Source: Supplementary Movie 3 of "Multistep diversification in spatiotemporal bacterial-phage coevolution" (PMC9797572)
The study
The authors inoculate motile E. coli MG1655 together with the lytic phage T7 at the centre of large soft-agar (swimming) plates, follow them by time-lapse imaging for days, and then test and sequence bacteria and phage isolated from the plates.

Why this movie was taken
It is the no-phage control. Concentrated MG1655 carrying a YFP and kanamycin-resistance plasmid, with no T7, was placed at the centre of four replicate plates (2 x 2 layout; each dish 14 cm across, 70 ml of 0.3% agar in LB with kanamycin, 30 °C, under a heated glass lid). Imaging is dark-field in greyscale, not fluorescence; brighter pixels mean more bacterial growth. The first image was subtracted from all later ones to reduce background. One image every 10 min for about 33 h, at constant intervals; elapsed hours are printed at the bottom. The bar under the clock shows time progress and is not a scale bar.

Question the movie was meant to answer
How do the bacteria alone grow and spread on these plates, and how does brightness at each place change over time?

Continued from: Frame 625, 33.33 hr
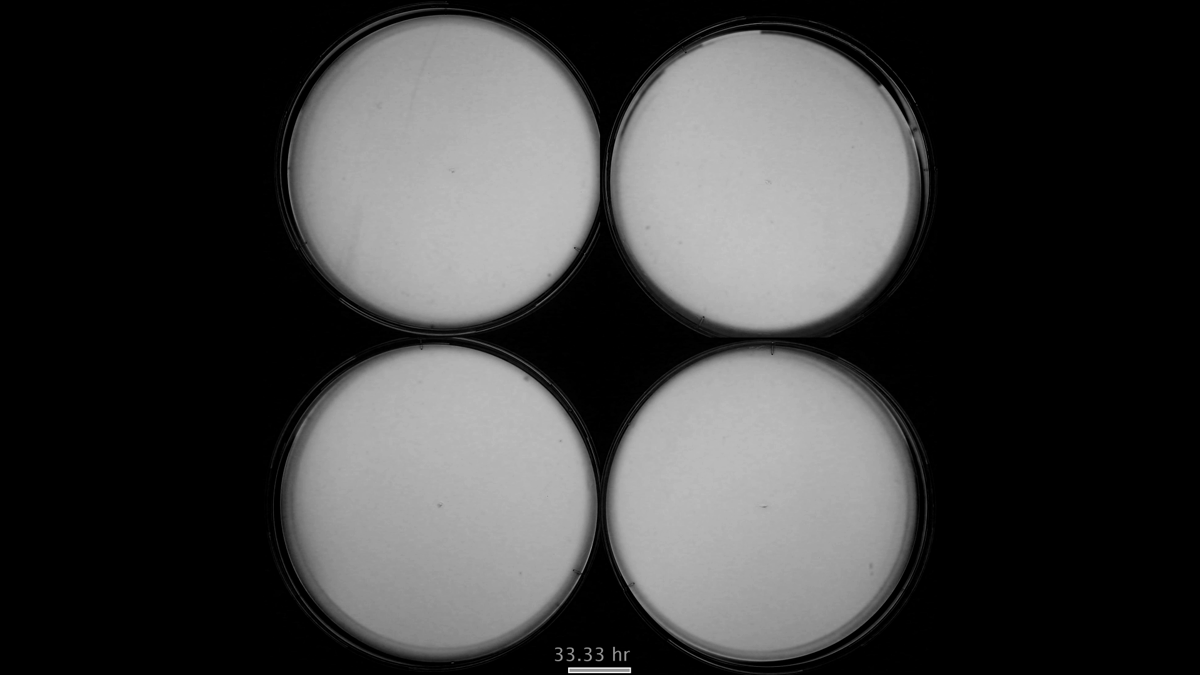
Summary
Motile *E. coli* swim through dilute agar, eat the nutrients they meet, and probably follow the attractant gradients this creates. Cells at the front pioneer fresh medium while those behind grow and fill it in. All four populations spread from the first hour and are near-circular colonies with two moving fronts by 4 hr. Their leading edge advances steadily at about 5 mm per hour until it meets the walls, from about 13 hr on the nearest side to nearly 15 hr on the farthest. A second wave follows about 6 mm behind, sharpens into a dense ring from about 5 hr, and disappears at the walls by about 15.5 hr. The two waves probably exploit different resources, perhaps serine and then aspartate as in classic swim-plate work, but the movie does not identify them. Behind the ring each zone goes on filling for several hours, so the old core levels first and the rim last. After late brightening near the walls, the lawns hold from about 20 hr, or about 24 hr at the wall itself, to 33.33 hr, consistent with stationary phase. No clearing appears.

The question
The movie answers this clearly for spread and for the brightness history. The frames at 4 and 11 hr show steady, circular invasion in all four replicates, and those at 20, 27.5 and 33.33 hr show a lasting plateau. A typical spot stays dark until the leaders arrive, brightens, dims by about 15% behind them, crests again with the ring a little over an hour later, dips by about 6%, and then climbs to come close to its final level roughly 3.5 to 7.5 hours after first arrival. Growth is answered only partly: dense lawns may saturate scattering, and intact dead cells still scatter, so neither cell number nor viability is known. Brightness on the outer sides of the array and near the walls is also affected by lighting. As a baseline, the bacteria alone produce no visible clearing within 33 hr. On the T7 plates filmed in the same study, the young colony instead fades between about 2 and 3.7 hr and visible growth returns only from about 8 hr, as separate, uneven sectors.

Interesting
1. The two waves keep a nearly fixed gap of 6 mm from 4 to 11 hr and beyond. The leaders may set the pace by exhausting one attractant before followers use another. The gap is certain, the cause moderately so. Test with receptor mutants (Δ*tsr*, Δ*tar*) or added serine or aspartate.

2. Each wave leaves a brief dip behind it, not a lasting bright trace, and the ring reaches the wall after the leaders stop. This favours cells that partly migrate on while others stay and grow, moderately surely, although changes in cell size or scattering could make the dip. Test by tracking sparse fluorescent cells and counting cells across the ring.

3. Regions colonised hours apart reach similar final brightness once lighting is allowed for. Local nutrient or oxygen may set yield regardless of arrival time; this is tentative, because scattering may saturate and cells or nutrients may redistribute. Test by plating agar cores for live counts from several radii, with varied LB strength and gel depth.

